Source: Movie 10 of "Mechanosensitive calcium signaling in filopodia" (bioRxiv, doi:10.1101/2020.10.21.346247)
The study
The authors use optical tweezers to pull on single filopodia (thin membrane projections) of cultured human cells, and record calcium inside them with a fluorescent sensor under different drugs and channel backgrounds.

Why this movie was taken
It is part of a test of whether L-type calcium channels play any role. The cell is a HEK-293 Piezo 1 knockout cell in medium with 10 µM amlodipine besylate, an L-type channel inhibitor added 30 min before the experiment and kept in throughout. It expresses mApple-myosin X (red; induces filopodia and usually clusters at their tips) and the calcium sensor GCaMP6f (green, brighter when calcium rises). A concanavalin A-coated microbead held in the optical trap is attached to the tip of one filopodium; the stage moves the cell away from the trap to pull on it. Left panel: bright field, green and red combined. Right panel: green only. The printed clock runs from 0 to 348 s, about 3 s between frames in this file. No scale bar; when pulling starts is not stated.

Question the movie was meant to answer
With the inhibitor present, what does the calcium signal do, if anything, in the pulled filopodium over time?

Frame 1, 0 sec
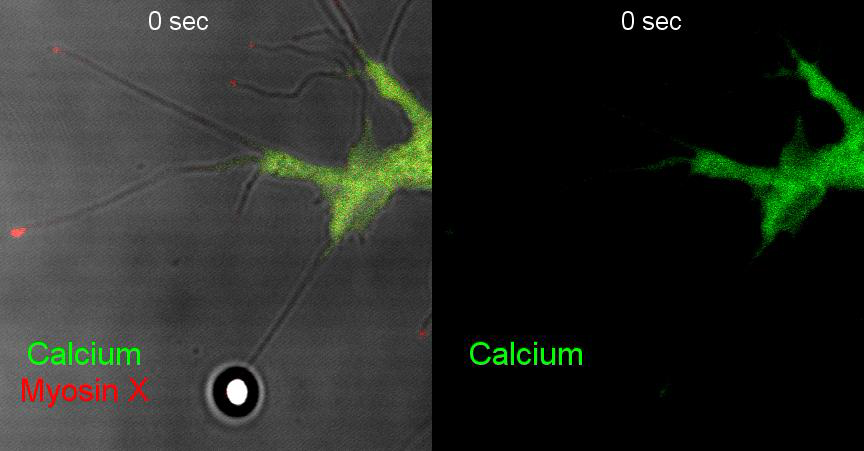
The HEK-293 cell starts with one filopodium tethered to the trapped bead and no local calcium flare. GCaMP6f glows fairly evenly through the lobed cell body and fades along its extensions, which fits resting calcium, although one frame cannot prove it. Thin filopodia hold so little cytoplasm, and therefore so little sensor, that a near-dark shaft is expected even at normal resting calcium.

Each filopodium is a membrane tube around a bundle of actin filaments. From other work, myosin X walks toward the growing ends of those filaments and gathers at tips, where it helps link actin to integrins; here it marks several free tips, most strongly that of a long filopodium reaching away from the cell. Concanavalin A binds surface sugars, so the bead grips the tethered filopodium, whose straight shaft suggests it is already taut, though a still frame cannot give the force.

Pulling should load both membrane and actin. Such load could open calcium channels directly, or indirectly through a change in membrane voltage. With Piezo1 deleted and amlodipine blocking L-type channels, a calcium rise in the pulled filopodium would point to another entry route or release from stores; persistent silence would be consistent with a need for L-type channels. Only a faint speck of GCaMP6f signal lies at the bead now.

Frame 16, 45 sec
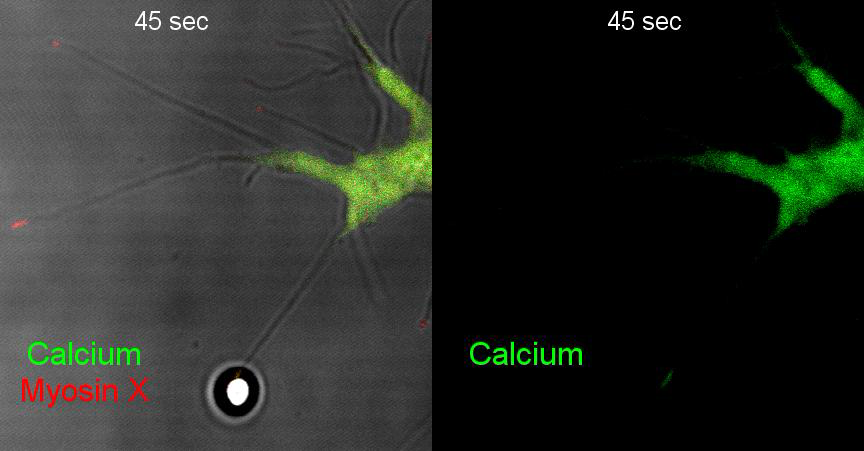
The tethered filopodium is being pulled steadily, and a weak local GCaMP6f signal is growing at its bead-held end. Free myosin X-marked tips shift away from the bead together with debris on the coverslip, at an even pace from the first frame, so the stage is already carrying the cell away. The root of the tether retreats further as the cell margin reshapes and side projections shorten, so the filopodium lengthens by about a tenth; its membrane and actin probably slide or extend to accommodate this.

The speck at the bead strengthens gradually into a short streak, while the shaft stays dark and the cell body shows no flare. No calcium wave is therefore seen travelling from the body. Local entry near the tip despite amlodipine and Piezo1 loss is one explanation. However, a faint myosin X signal now appears there too, so more tip cytoplasm drawn around the bead, or a tip coming into focus, could brighten the sensor without any calcium rise.

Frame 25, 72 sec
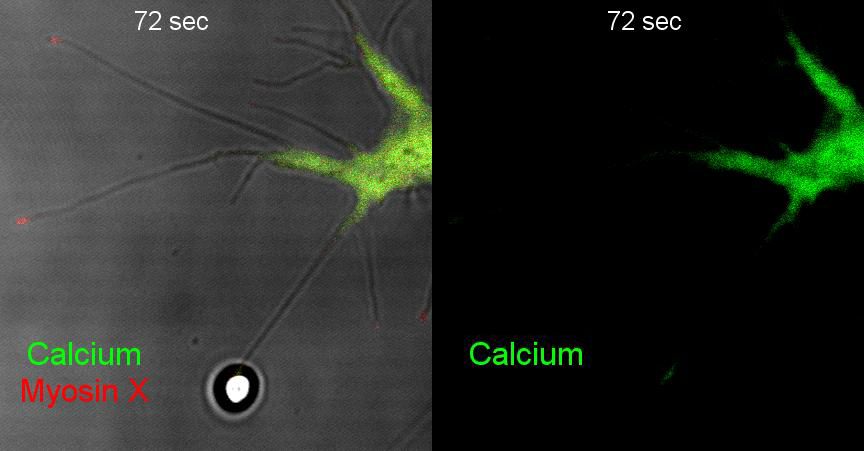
The cell is remodelling the root of the tether, while calcium at the bead-held tip shows no sustained rise. The broad, GCaMP6f-filled corner narrows from about 54 s into a slender cone still aligned with the tether, as the margin on either side draws back. Cortical contraction against the anchored filopodium probably leaves this cytoplasm-filled neck; tether tension alone could also draw it out. The free tips shift only slightly, so this is mostly local reshaping rather than a large stage displacement.

GCaMP6f at the tip brightens briefly near 54 s, then falls back and stays weak through 72 s. That weakens the earlier idea of steadily growing signal: flickering entry is possible, but so are small movements in focus or sensor content beside the bead. The shaft remains dark, and the neck's signal is continuous with the body, so it reports cytoplasm there rather than a calcium wave. So far, this filopodium shows no convincing pull-evoked response under amlodipine.

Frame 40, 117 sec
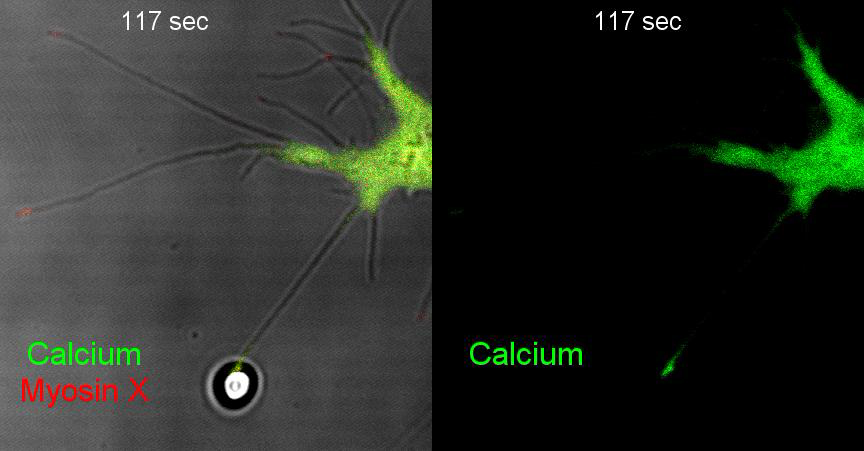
The pulled filopodium now fires repeated calcium transients that begin at its bead-held tip, despite amlodipine and Piezo1 loss. Its shaft is dark at 81 s. At 84 s GCaMP6f at the tip jumps about tenfold and fades along the shaft toward the root, and at 87 s the whole filopodium is lit. The shaft is nearly dark by 90 s and the tip follows by 93 s. A second flash at 96 s is again strongest near the tip, a third fills the shaft at 102 to 105 s, and at 114 to 117 s only the tip flashes. The earlier reading of no convincing response therefore no longer holds.

The shaft stays equally visible in bright field, so focus or refilling with sensor is an unlikely cause. Unpulled filopodia do not flash and the cell body brightens only slowly, without matching spikes, which favours local entry near the tip. Channels other than L-type and Piezo1 probably open in bursts, with pumps and diffusion clearing calcium between them. The stage has pulled steadily from the start, so the delay hints at a strain threshold. A neighbouring free filopodium kinks and shortens at 84 s; any link is unknown. Meanwhile the cytoplasm-filled neck withdraws into a short root.

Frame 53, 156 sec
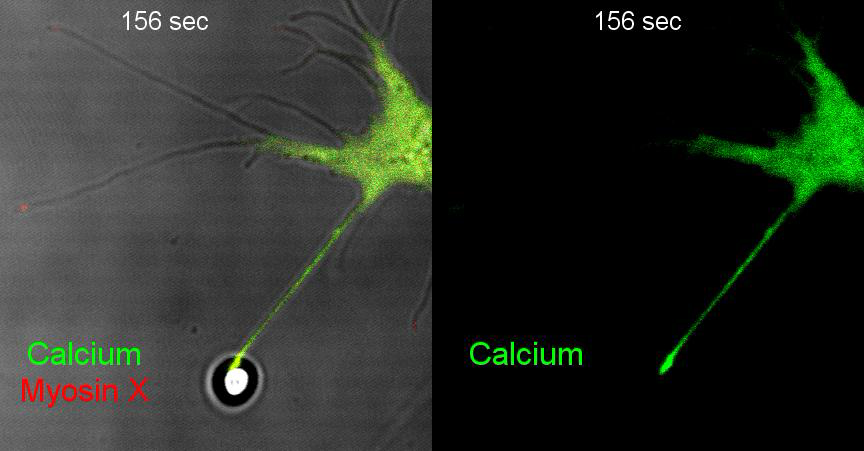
The pulled filopodium moves from separate flashes to a prolonged calcium rise that starts at its bead-held end. The tip is almost dark at 120 to 123 s. It brightens again from 126 s, and by 129 to 132 s the signal reaches only the shaft beside it; at 135 s GCaMP6f lights the full length. The shaft then eases through 141 to 153 s, staying brightest near the bead, before flaring at 156 s, this time most strongly in its root half.

This order favours calcium entry near the bead, with spread or further channel opening along the shaft; the 156 s flare suggests that root-side channels can also open. The tip's near-disappearance and quick return weaken the idea that extra sensor made its lingering glow. Because GCaMP6f dims within about a second once calcium falls [PMC5138832], entry probably continues or recurs faster than pumps clear it.

The filopodium lengthens by only a few percent, but the stage is still moving, so it remains under active pulling. The body shows no spike with the filopodium; it dims at 123 s as the focus shifts, then recovers slowly. Free filopodia do not flare, so the response remains local, and L-type channels look dispensable here if amlodipine's block is complete.

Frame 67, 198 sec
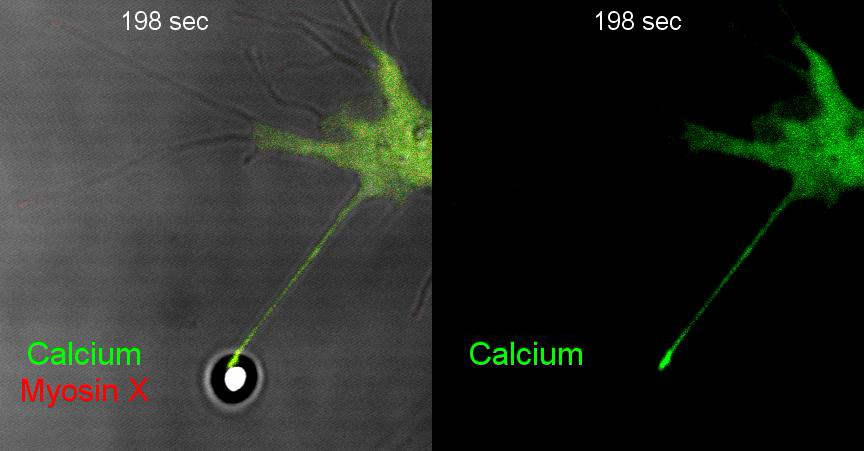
The pulled filopodium now holds calcium high at its bead-held tip while its shaft flares every 9 to 15 s, so amlodipine still has not silenced it. After dimming at 159 to 162 s the shaft flares at 165 s, again around 171 to 174 s, at 180 s and at 189 s, with weaker spells between, and eases by 198 s. The flares are strongest in the root half, while the stretch beside the bead changes much less. GCaMP6f at the tip stays too bright for small changes to show. Persistent or rapidly repeated entry near the bead, with separate bursts through channels along the shaft, would explain this; pumps and dilution into the body probably clear the shaft between bursts.

The filopodium barely changes length, but the stage keeps moving until about 190 s and draws the bead with it, so the flares occur under continued loading. Meanwhile, the cell spreads thin, GCaMP6f-filled sheets between its two arms and beside the tether root, probably by branched-actin protrusion. The root's cone merges into this broader margin. The body shows no matching flares, so the fluctuations remain local, and nothing links them to the spreading.

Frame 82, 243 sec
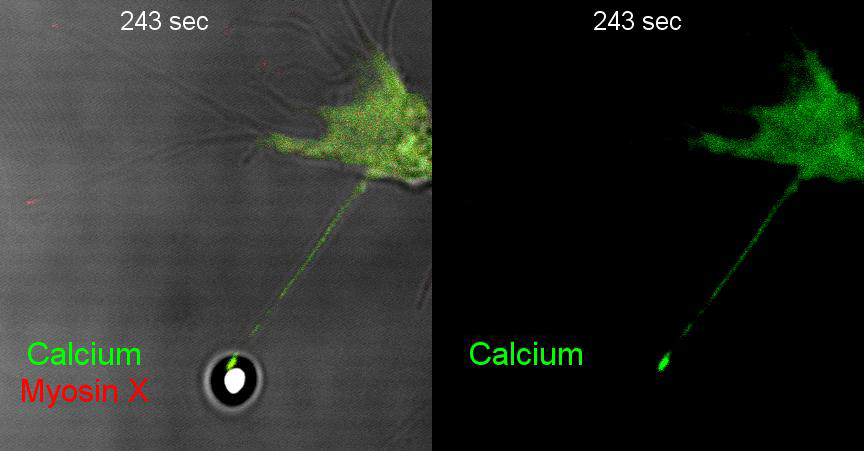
The pulled filopodium keeps a strong GCaMP6f signal at its bead-held tip under amlodipine, but tip and shaft are separating now that the stage has stopped. The root half flares at 201 s, weakens at 204 s and is bright again from 207 to 222 s, then declines to a low at 240 s. Meanwhile the stretch beside the bead grows faint and patchy, and by 243 s a near-dark gap separates tip from shaft.

Calcium spreading from the tip should favour the adjacent shaft, so the earlier tip-to-shaft picture does not explain the root-side rise. Entry along the shaft is possible, but a small swelling near the root and fainter bright patches along the shaft drift toward the cell, so moving cytoplasm probably adds sensor there. The patches suggest retrograde flow of the actin core and its contents. The gap could then be membrane tube left behind; in HeLa cells, pulling on concanavalin A beads usually drew out such actin-free membrane tethers [PMC6689027].

Body and tip both drop around 204 s as the focus shifts, so that step is not a calcium change. The gap keeps deepening afterwards, so defocus alone does not explain it. The lasting tip signal still fits local entry, though retained sensor may contribute.

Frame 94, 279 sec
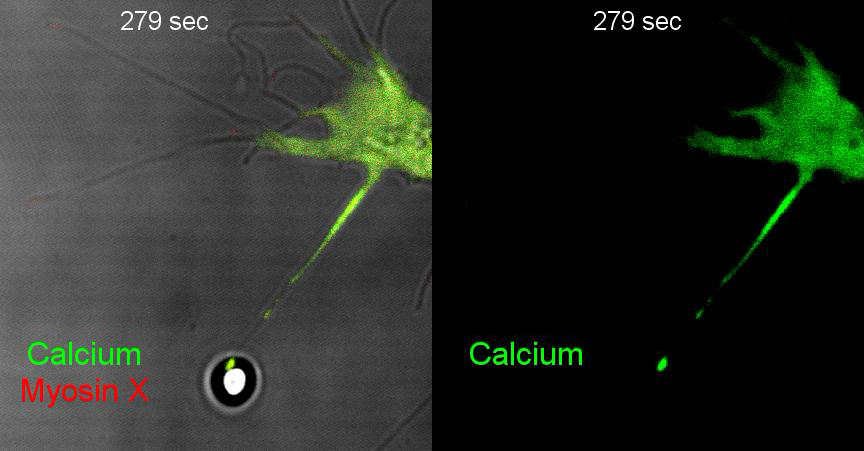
The pulled filopodium fires two more calcium bursts under amlodipine, now in its shaft and not at its bead-held tip. GCaMP6f flares along the root half at 249 s, falls by 255 s, reaches its weakest at 267 s and recovers through 276 s. By 279 s the same region flares more strongly, outshining the cell body.

Each flare is brightest part-way along the shaft, with a dimmer neck beside the body, so a wave from the body is unlikely and entry through shaft channels is favoured. The rapid drop after 249 s makes leftover cytoplasm, suggested earlier for the root-side rise, insufficient alone, although the shaft looks wider at 279 s and may also hold more sensor.

The tip stays bright and compact and does not follow the flares. The gap beside it widens because a bright spot at the far end of the shaft, with fainter patches behind it, marches steadily toward the root. Bright field still shows a thin strand from spot to bead, so the tether is unbroken. The actin core has probably let go near the bead and is flowing back, leaving a thin membrane tube that limits exchange of calcium and sensor. The body brightens only modestly.

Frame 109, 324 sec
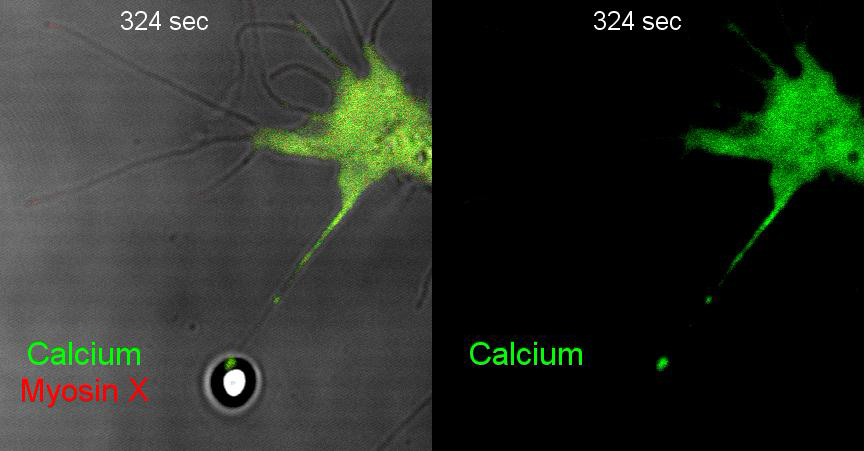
The pulled filopodium's root side flares a few more times and then subsides, while the cell draws cytoplasm back from its base and rebuilds a broad root. After 279 s, GCaMP6f near the root stays high to 285 s, drops by 291 s, peaks again at 297 s and briefly at 306 s, then falls by 312 s; the body dims at that moment too as the focus shifts, so part of this fall is optical. At 324 s the root side recovers, but the cell body brightens with it, so this rise is not clearly local.

The thickened part of the shaft gathers into a one-sided bulge that enlarges by 297 s and merges with the advancing cell margin by 318 s. Extra cytoplasm therefore probably contributed more to the 279 s flare than I allowed, and also to the 297 s one. The bright spot at the far end of the shaft continues rootward, mainly before 300 s, which fits slowing retrograde actin flow.

The bead-held tip persists but dims by 324 s, across a still-dark gap. A free filopodium near the upper margin now carries dim, patchy GCaMP6f without flaring. Amlodipine has not abolished the local response, though it is now weaker.

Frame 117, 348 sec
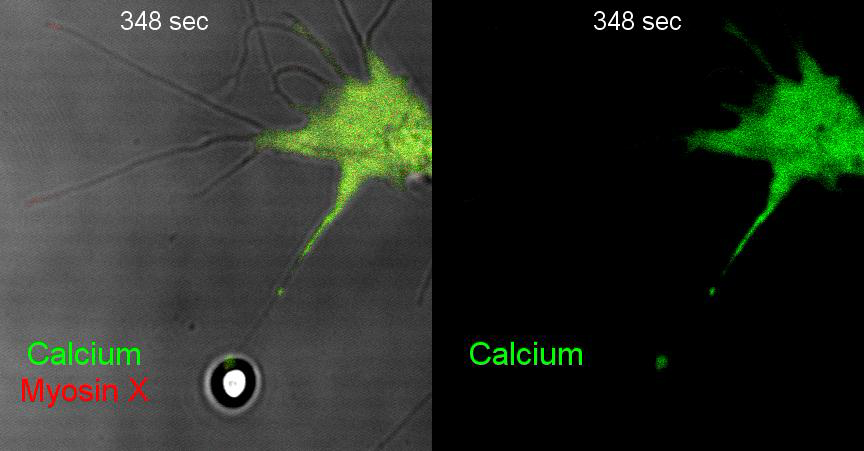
The pulled filopodium's calcium activity keeps winding down at its bead-held tip, while its root side shows only a mild late rise. GCaMP6f at the tip fades gradually, by about two fifths, to a dim, rounded patch. Falling calcium is likely, though sensor bleaching or slight defocus could contribute, especially since the near-dark gap probably limits resupply. The root-side shaft stays low from 327 to 339 s and brightens by 342 to 345 s along with the root and, modestly, the body, so this is not a clear local burst.

The broad root narrows into a tapered neck, probably through cortical contraction against the tether. The distal bright spot pauses and then creeps further rootward after about 336 s, consistent with retrograde actin flow, while a faint strand still joins it to the bead.

No untethered filopodium shows a comparable flare. Overall, this cell's filopodium responded repeatedly despite amlodipine and Piezo1 loss, arguing against an essential L-type role here if the block was complete.

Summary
Each filopodium is a membrane tube around bundled actin; the trapped bead grips one tip. Coverslip debris shows the stage carrying the cell away at a steady pace from the first frame until about 190 s, so pulling is under way throughout that time. By 72 s the tether had lengthened by about a fifth, mostly because the cell margin drew back, with only a weak, flickering tip signal. At 84 s GCaMP6f jumped about tenfold at the tip and faded toward the root; by 87 s it lit the whole shaft. Further flashes came at 96 s (mainly tip) and 102 to 105 s (full length). After near-darkness at 120 to 123 s the tip lit first again, the shaft filled by 135 s, and from 156 to 201 s flares recurred every 9 to 15 s, strongest in the root half. Entry from the medium, opposed by pumps and diffusion, is probable. After the stage stopped, a dark gap opened beside the bead and bright patches drifted rootward. Later flares at 249, 279 to 285, 297 and 306 s were on the root side, where moving cytoplasm probably added sensor to those from 279 s on. By 348 s the tip had faded. The body showed no clear early flare in step with the filopodium; its abrupt dimmings coincide with focus shifts.

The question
With amlodipine present, calcium in the pulled filopodium still rises repeatedly and locally, beginning at the bead-held tip. The clearest evidence is the dark shaft at 81 s, the tip-first onset at 84 s and the fully lit shaft at 87 s, the repeats at 96 and 102 s, and the tip-first return from 126 to 135 s. Later root-side brightening is harder to interpret because cytoplasm moved there. In a companion movie of another amlodipine-treated filopodium (Movie 9) the tip brightens but the shaft stays almost dark, and in one pulled in calcium-free medium (Movie 7) only a faint tip streak remains. The drug's outcome therefore differs between cells, and a tip glow alone is not the full response. The movie answers clearly what the signal does, but only partly whether L-type channels matter: they do not appear essential here if the block was complete. One cell cannot exclude a smaller contribution, prove that pulling triggered the response or identify the channel.

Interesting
First, the first flash comes more than 80 s into a steady pull, and flares then recur. A strain threshold might have to be reached before channels open in bursts; moderately likely. Fast imaging with force clamping, then calcium removal or store depletion, would test this and the calcium source.

Second, from about 225 s a bright spot and fainter patches march rootward, leaving a dark gap, while bright field still shows a thin strand to the bead. The actin core has probably let go near the bead and flows back, leaving a bare membrane tether, the usual outcome when HeLa filopodia are pulled by concanavalin A beads [PMC6689027]. The separation and its direction are clear, the mechanism probable. Labelled actin, a membrane dye and a calcium-insensitive volume marker would test it; photobleaching the tip would measure exchange.

Third, the bead starts to follow the stage at about 45 s, moves roughly half as far as the stage by 198 s, then returns by about a third once the stage stops. This timing fits tension building and then relaxing, but the shift runs along the stage's path and not along the tether, so confidence is low to moderate. Calibrated trap force recorded alongside GCaMP6f, with an untethered bead as reference, would test it.

